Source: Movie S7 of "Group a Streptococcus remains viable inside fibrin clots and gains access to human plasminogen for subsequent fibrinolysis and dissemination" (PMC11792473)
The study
The authors trap group A Streptococcus (GAS, Streptococcus pyogenes), skin-tropic clinical isolate AP53, in fibrin clots and use live imaging, plating and RNA-seq to study how the bacteria and clots behave when human plasminogen (hPg) is supplied. AP53 carries a natural inactivating mutation in the CovS sensor.

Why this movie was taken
It moves the clot assay into a 3D engineered microvessel (EMV), a channel in collagen I hydrogel lined with human umbilical vein endothelial cells. Wild-type (streptokinase-positive) AP53 expressing mCherry (red) was enmeshed beforehand in fibrin made from Alexa Fluor 488-labelled fibrinogen (green) and thrombin. The clot suspension in THY broth was added to the device, then hPg (175 µg/mL) directly afterwards, without pre-incubating it with the bacteria. The grey background appears to be transmitted light. Single panel; printed clock 0 to 1080 min, 109 frames, so about 10 min apart. Scale bar 100 µm.

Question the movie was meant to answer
What happens over time to the labelled fibrin and the bacteria in the microvessel when hPg is supplied from outside the clot?

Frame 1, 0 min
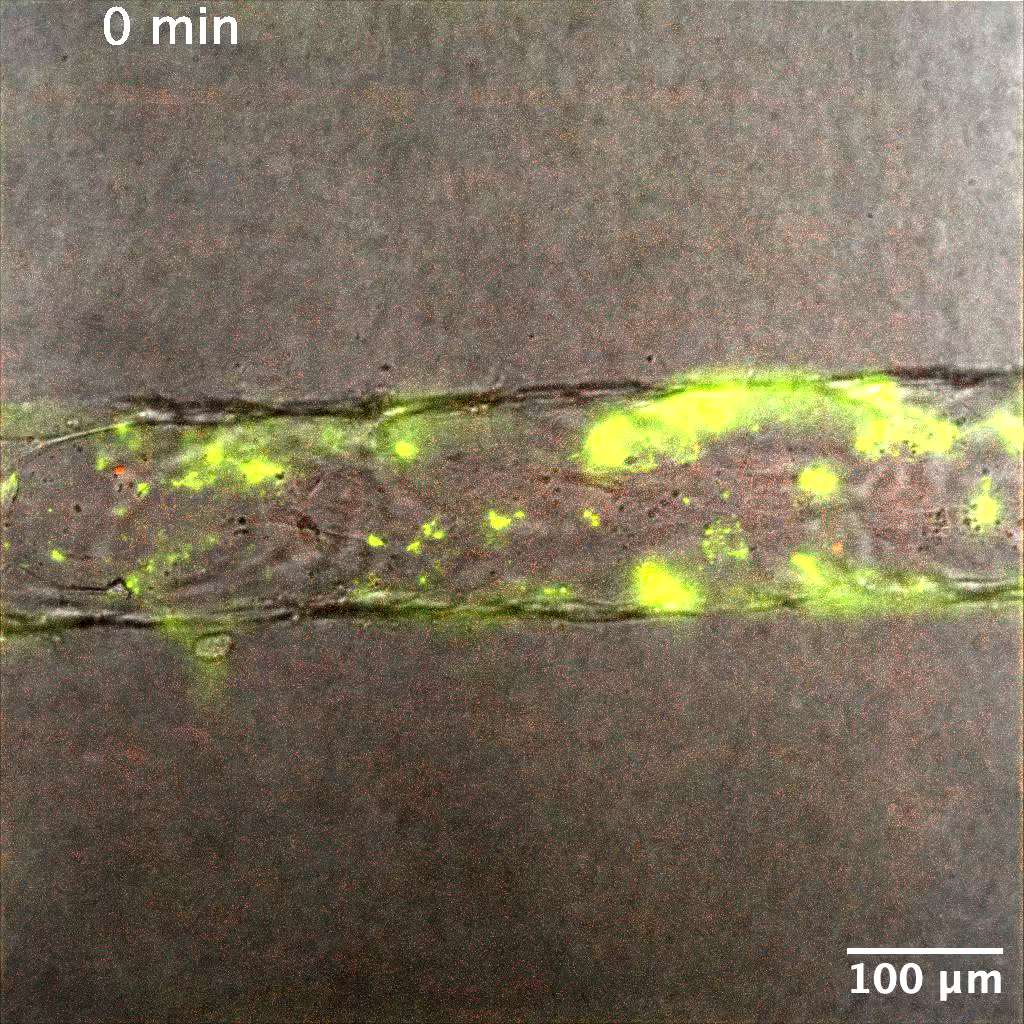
Fibrin clots carrying group A Streptococcus now sit inside an endothelium-lined channel, at the start of their exposure to plasminogen. HUVECs form the vessel wall, seen as two dark, uneven borders roughly 140 µm apart, and collagen I gel surrounds them. Plasminogen is an inactive zymogen. In other work, GAS streptokinase binds it and exposes its active site, generating plasmin that cuts fibrin. Skin-tropic strains like AP53 typically also capture plasminogen on the surface M protein PAM, and loss of CovS function tends to raise streptokinase output. Here plasminogen must diffuse in from the lumen and meet streptokinase made by trapped bacteria, so the experiment asks whether the clot dissolves and frees them. Endothelial plasminogen activators could also contribute.

Fibrin is still abundant but not one continuous plug: Alexa 488 marks a large mass along one wall, smaller clumps against the other and scattered fragments in the lumen, probably pieces of the loaded suspension. Faint label beyond one wall, beside a rounded body, may mean local leakage into the gel. Bacteria are scarce, with only a couple of distinct mCherry spots, although intense fibrin signal could mask others inside the clumps. Neither lysis nor growth can be judged from this single frame.

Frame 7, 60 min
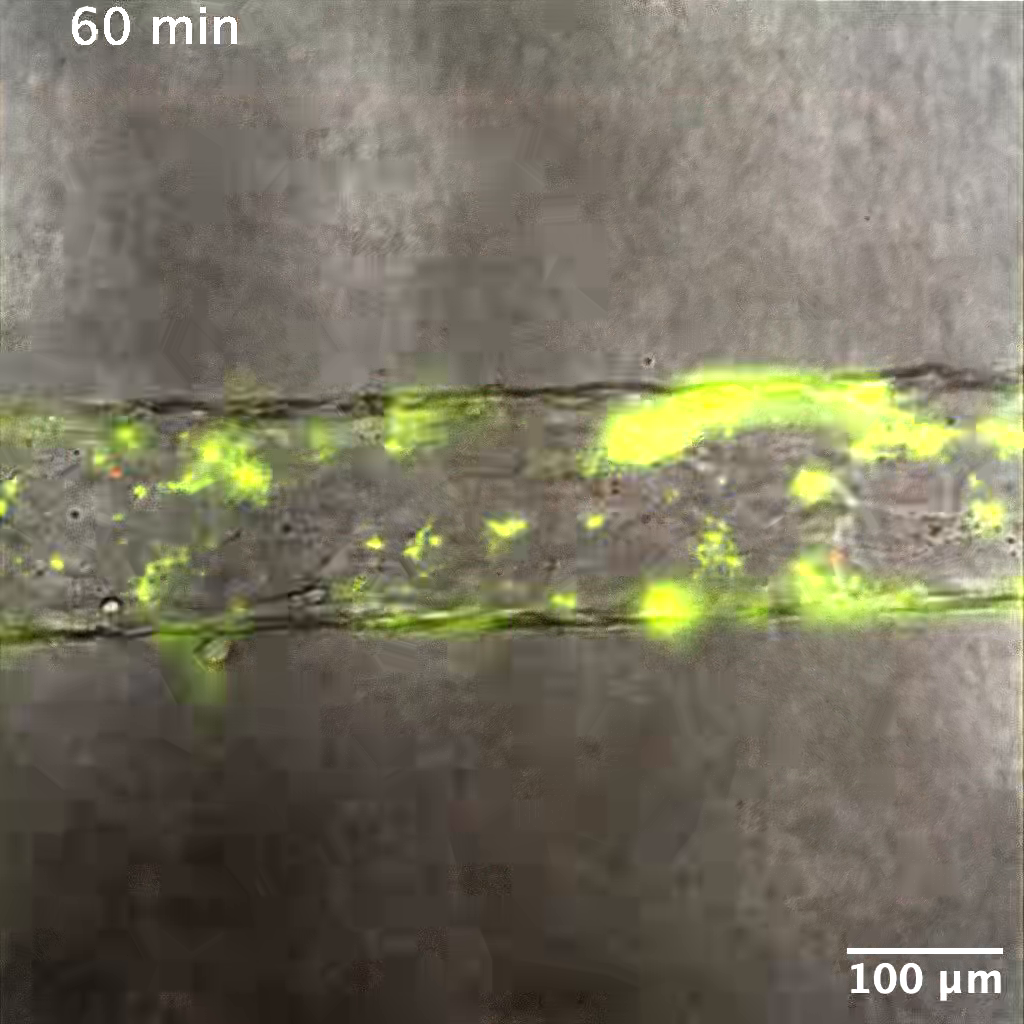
Fibrin in the microvessel has not measurably dissolved in the first hour. The large wall-attached mass and the lumen fragments keep their places and roughly their outlines, and the small changes in clump shape and brightness are no more than settling or focus drift would give. The clots are therefore resting or stuck in place, not being swept along.

The two mCherry spots persist near their original positions without clear enlargement, so neither outgrowth nor escape of bacteria is visible. Plasmin is probably still scarce because few bacteria have secreted little streptokinase. Diffusion over 100 µm should take plasminogen only minutes, but spreading along the channel from the loading port could take hours, so a supply delay also remains possible.

The endothelial lining is more active: a dark, irregular cell or piece of debris moves to the far wall, and a rounded, refractile body appears near that wall by about 40 min. These could be HUVECs rounding or detaching, but both walls remain continuous.

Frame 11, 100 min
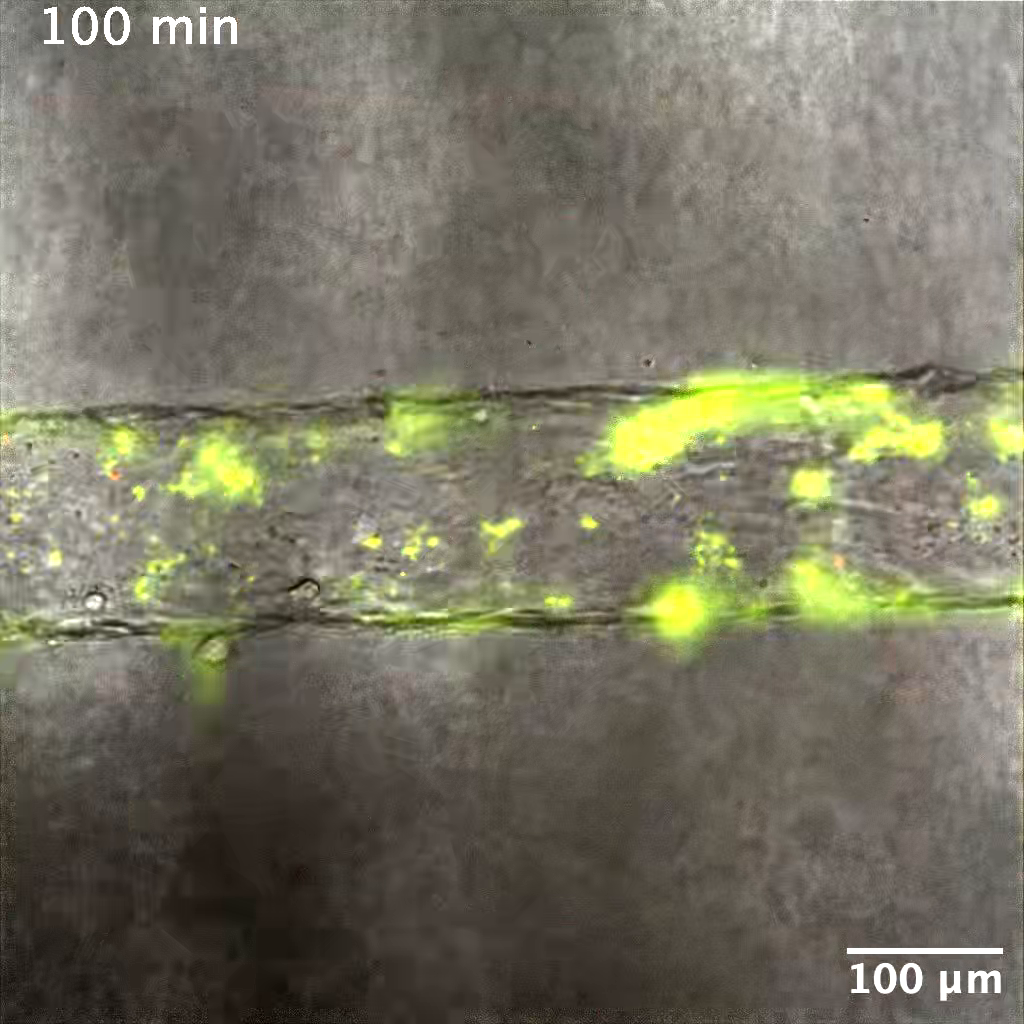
Fibrinolysis is still not evident at 100 min. The wall-attached fibrin mass and most lumen clumps keep their places and broad outlines. The large mass looks slightly patchier toward one end, which could be early thinning by plasmin, but the difference is too close to focus and image-quality changes to count as lysis. If plasmin is forming, it is not yet cutting enough crosslinks between clot regions to release large pieces.

Bacteria remain sparse: the two earlier mCherry spots persist at about the same size, and a third faint one shows at the edge of the view from about 90 min. It may have drifted in or come into focus, so it is weak evidence of growth.

The clearest movement is along the far endothelial wall, where a flattened body becomes more arched and refractile, and the nearby round body shifts by roughly 10 µm. These are probably HUVECs retracting or loosely attached, while the lining as a whole stays continuous.

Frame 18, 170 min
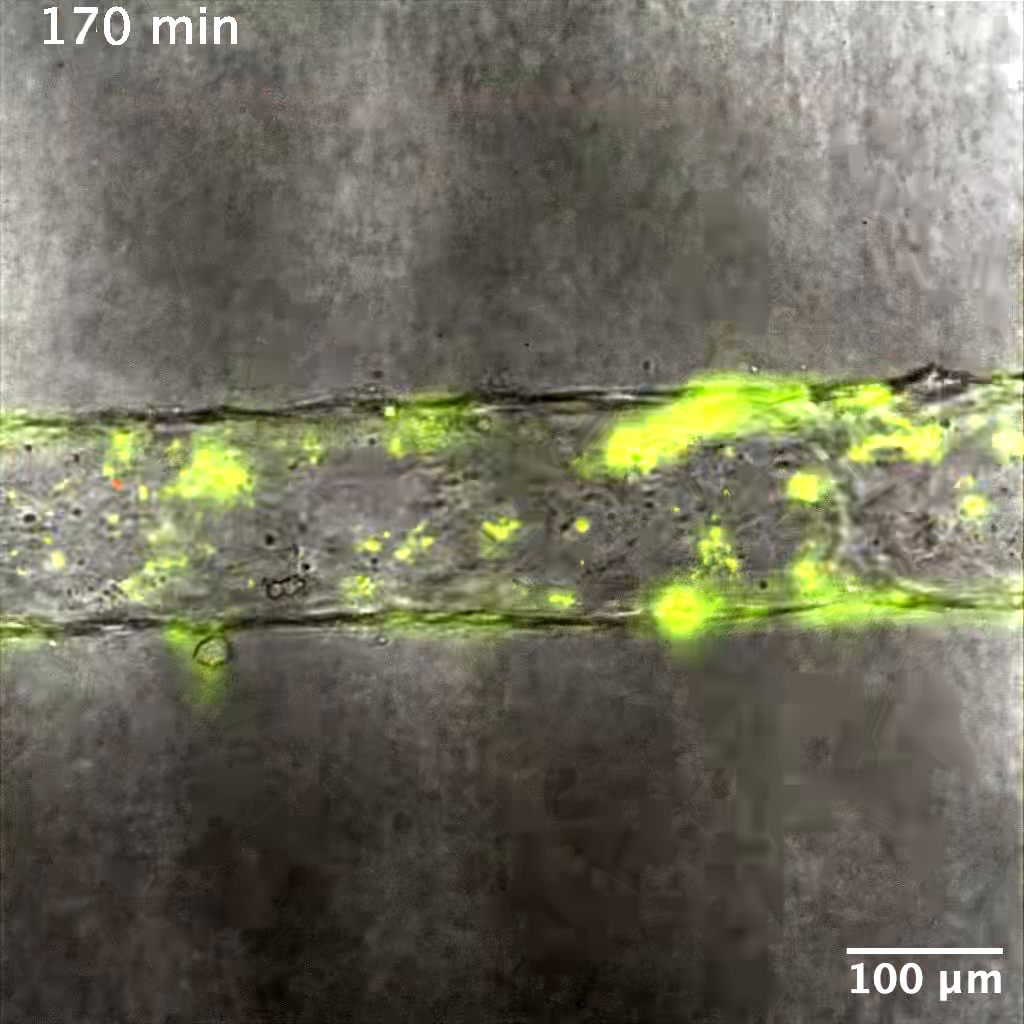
Fibrin still shows no measurable net loss at 170 min, although the clot is being reshaped locally. The bridge joining the two halves of the large wall-attached mass fades, mostly between 120 and 140 min, until the dark endothelial border shows through it. The fading is only about a tenth of the label there and returns the bridge to its brightness at 0 min, while the dense halves stay bright and anchored. The clump on the opposite wall looks more knotted but covers the same area. Tension from HUVECs or a small focus change explains this at least as well as plasmin cutting the thinnest fibrin first.

Beside the fading bridge, a pale, faintly fibrin-labelled strand bows into an arc across the lumen. It may be a fibrin strand or the edge of an endothelial sheet being pulled, which favours a mechanical contribution.

Bacteria show no outgrowth. The upstream mCherry spot persists, and the one at the edge of the opposite-wall clump keeps its place but is only faint by 170 min. Another appears briefly beside a neighbouring clump at 150 min, so drift through focus is possible. The loose bodies near that wall shift or disappear, but both walls remain continuous.

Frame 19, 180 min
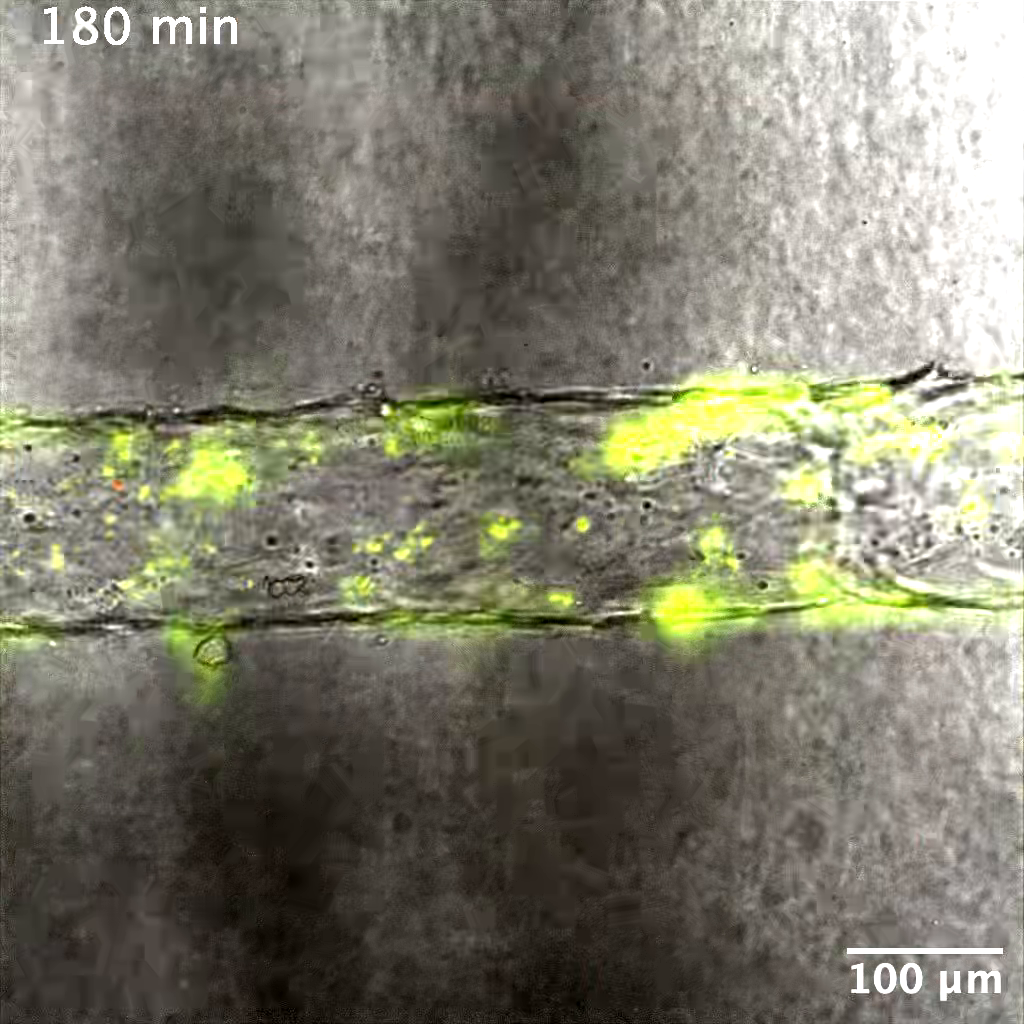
Fibrin shows no clear lysis over these 10 minutes. The dense wall-attached mass, the knot on the opposite wall and most lumen fragments keep their places and outlines. The downstream half of the large mass looks paler and more broken, but transmitted light brightened strongly on that side and washes out the label, so this cannot be read as fibrin loss. The gap between the two halves is still visible but lies under the same brighter light, so it gives no new evidence of thinning. If plasmin is acting, it is still confined or slow, and the clots remain anchored.

Beside that gap, the arched strand is harder to trace and the lumen looks rougher and more refractile. The strand and nearby HUVECs may be shifting or loosening, though the brighter light alone could bring out this texture.

The upstream mCherry spot stays put without enlarging, so bacterial outgrowth or release is still not visible. Both endothelial borders remain continuous.

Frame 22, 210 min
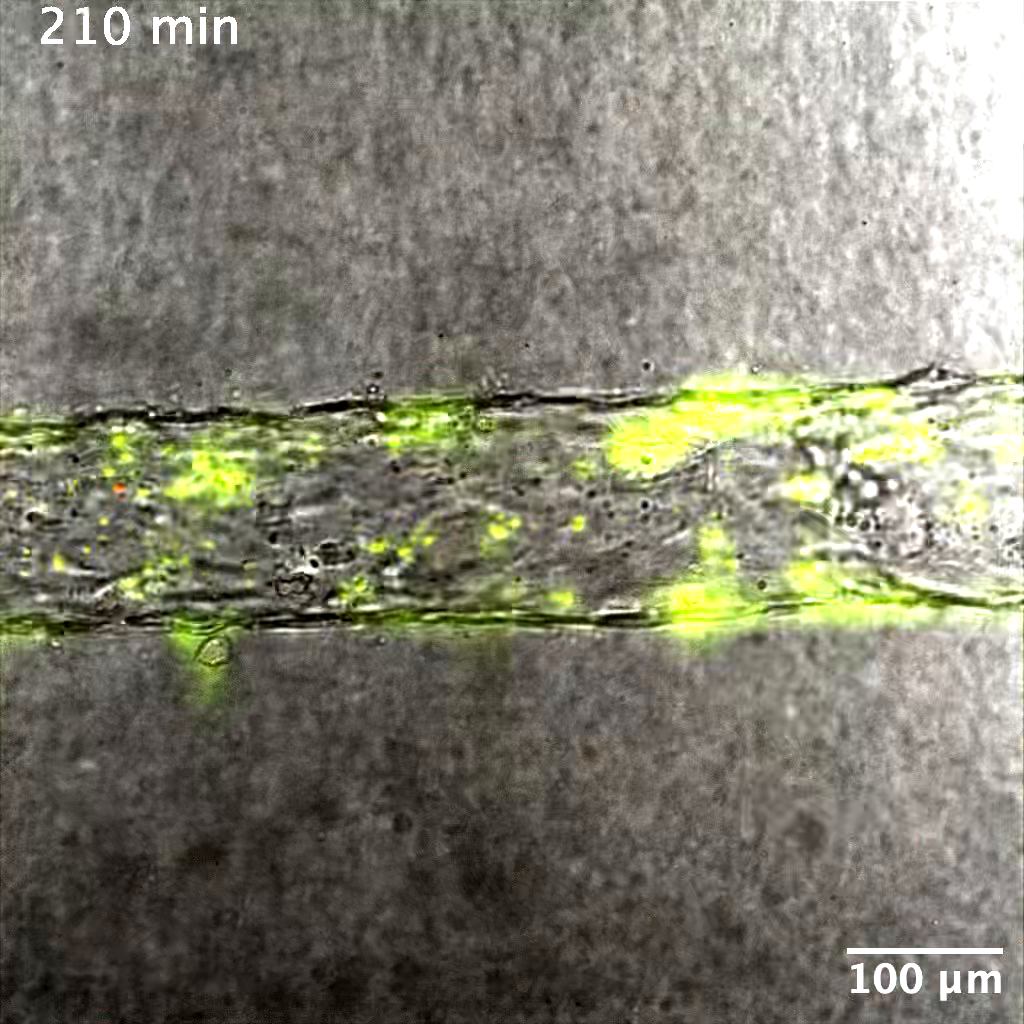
The endothelial vessel is starting to narrow while its fibrin remains largely intact and anchored, without the loss expected from rapid, clot-wide plasmin action. Its upstream half has closed from about 144 µm at 60 min to about 134 µm now, probably because HUVECs are contracting against the collagen, although settling of the gel is possible.

Fibrin in the downstream half of the large wall-attached mass is no dimmer than at 180 min, under equally bright transmitted light. Its paleness is therefore a one-time step in the imaging, not progressive lysis. The gap between the halves stays open. The knot on the opposite wall becomes flatter and more diffuse, blending with the clump above it. Local softening by plasmin is possible, but so are settling, cell traction and a focus change.

In the gap, a cluster of round, refractile bodies, several about 10 µm across, becomes distinct by 200 min and persists. These are probably HUVECs rounding up or large membrane blebs, suggesting local loss of adhesion or injury. Fibrin loss, traction or bacterial products could contribute, but cause and effect cannot be separated.

The lone distinct mCherry spot stays in place, slightly brighter but within frame-to-frame variation, so bacterial outgrowth is still not evident.

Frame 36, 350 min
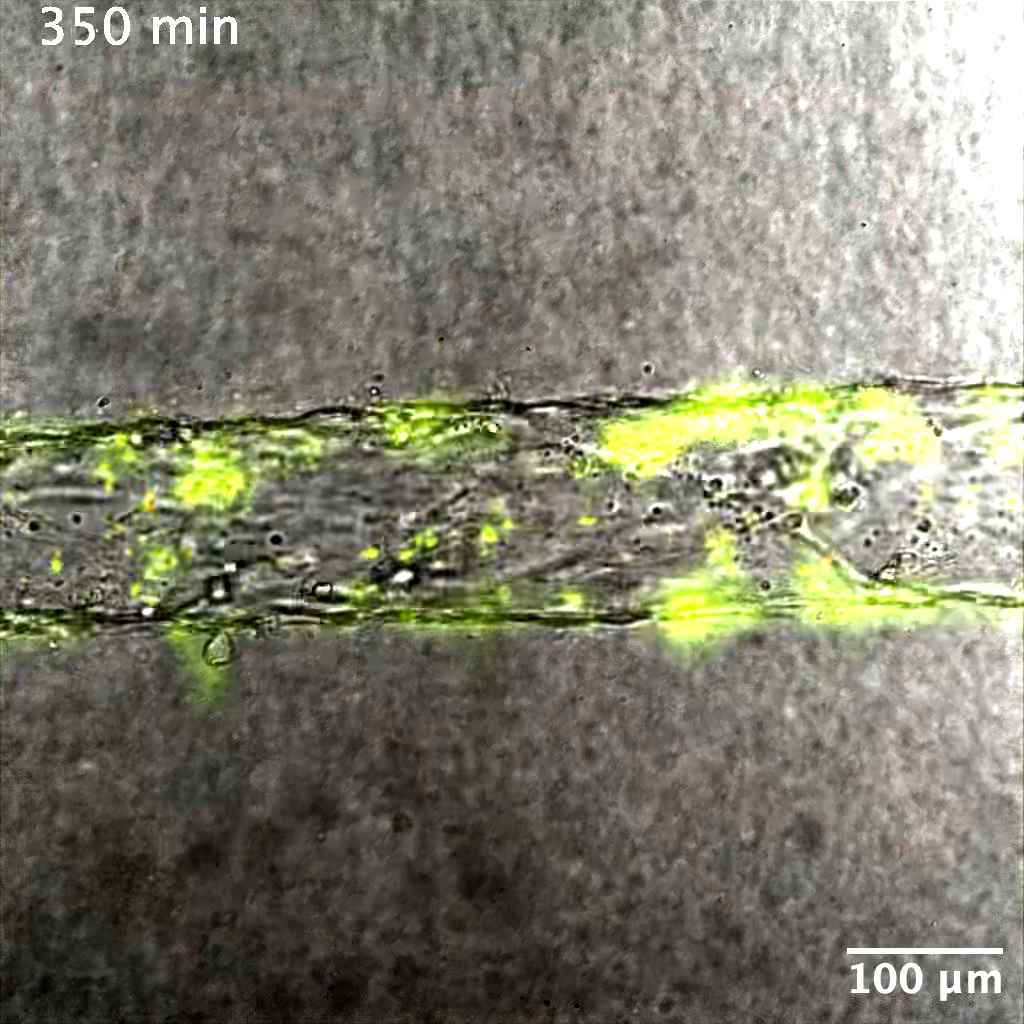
The endothelial cells, rather than the fibrin, are remodelling most over these 140 minutes, and the vessel keeps narrowing. Both walls move inward, taking the upstream half from about 134 to 125 µm, and the gel on the two sides draws roughly 1 µm closer together. Contractile HUVECs pulling on the collagen would explain this. In the gap beside the large clot, a branched strand spans much of the lumen by about 260 min, then thins and shifts until a straight segment runs from the opposite wall to a rounded body. Change over tens of minutes fits HUVECs extending or retracting processes under tension, though a folded cell sheet is possible. Round bodies come and go around it and at the clot's upstream tip, suggesting continued rounding or blebbing.

Fibrin remains abundant and anchored. Label between the two halves of the large clot even brightens again, so that gap was not a lasting loss of fibrin. Plasmin activity still appears too low, or too local, for bulk lysis.

Two bacterial foci remain, both without clear enlargement. The mCherry spot that becomes distinct beside the strand by about 250-260 min lies within 10 µm of the one last seen there at 170 min, so it is probably the same bacteria returning to focus. The upstream spot has been carried about 20 µm along with moving clot fragments.

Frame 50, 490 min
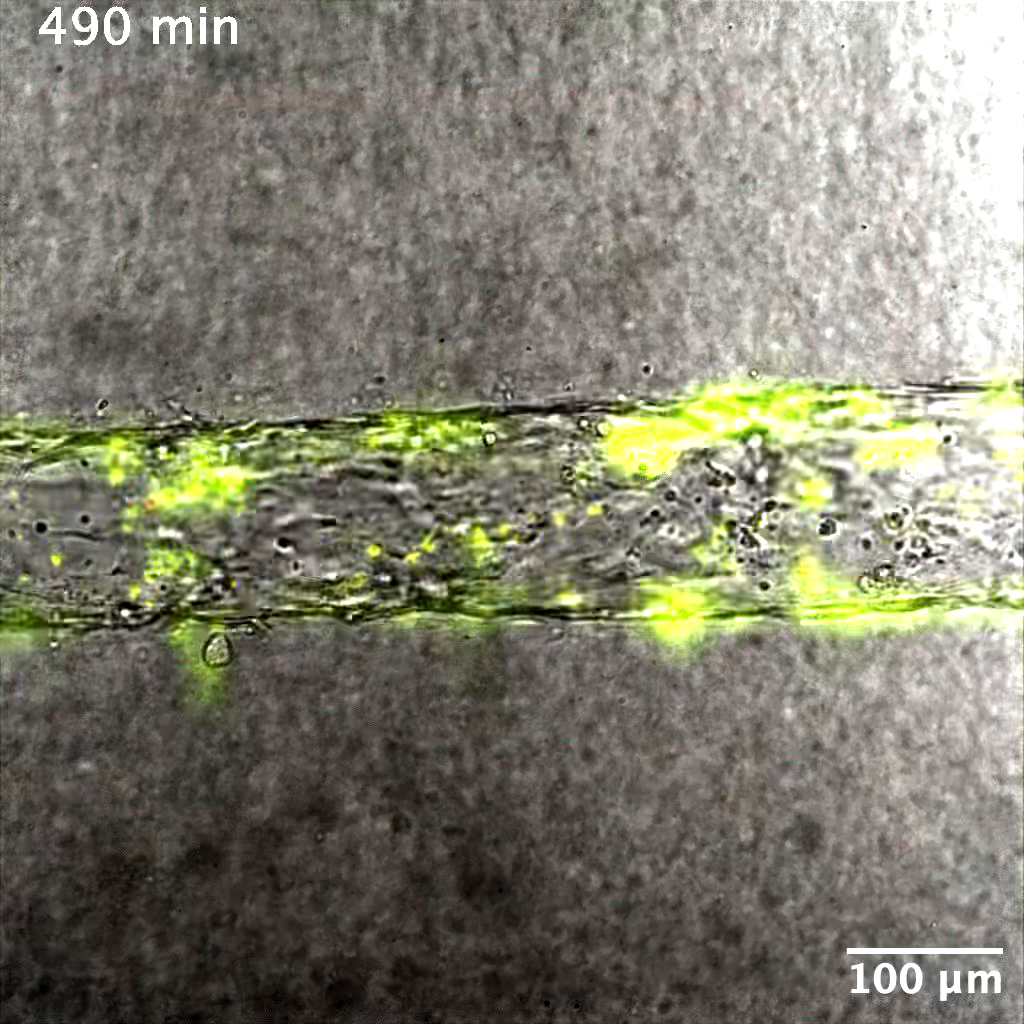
Endothelial cells continue to rearrange the clots, with no bulk fibrinolysis after about eight hours. The strand beside the large clot is lost over the first hour or so, and round bodies spread downstream across the lumen until several clusters fill that stretch by 490 min. A HUVEC process or sheet losing its anchorage, then rounding or blebbing, would fit, although its detachment is not directly resolved. The vessel narrows only a little more, to about 121 µm upstream, so contraction is levelling off.

Fibrin label in the large wall mass is unchanged. The opposite clump's lumen-facing extension fades, which local plasmin cutting, traction or focus could each explain, and the dense parts remain anchored. Upstream, the compact clump spreads sideways, gains some label and draws closer to the one below, mostly by 420 min, suggesting a shared cell sheet or fibrin mesh gathered under tension. Label outside the wall is unchanged.

The upstream mCherry spot rides along the clump's edge without sustained enlargement. The one near the former strand is detected at the same site only now and then, as at 400 min, and is faint by 490 min. Outgrowth is still not visible, so local streptokinase supply may remain limiting.

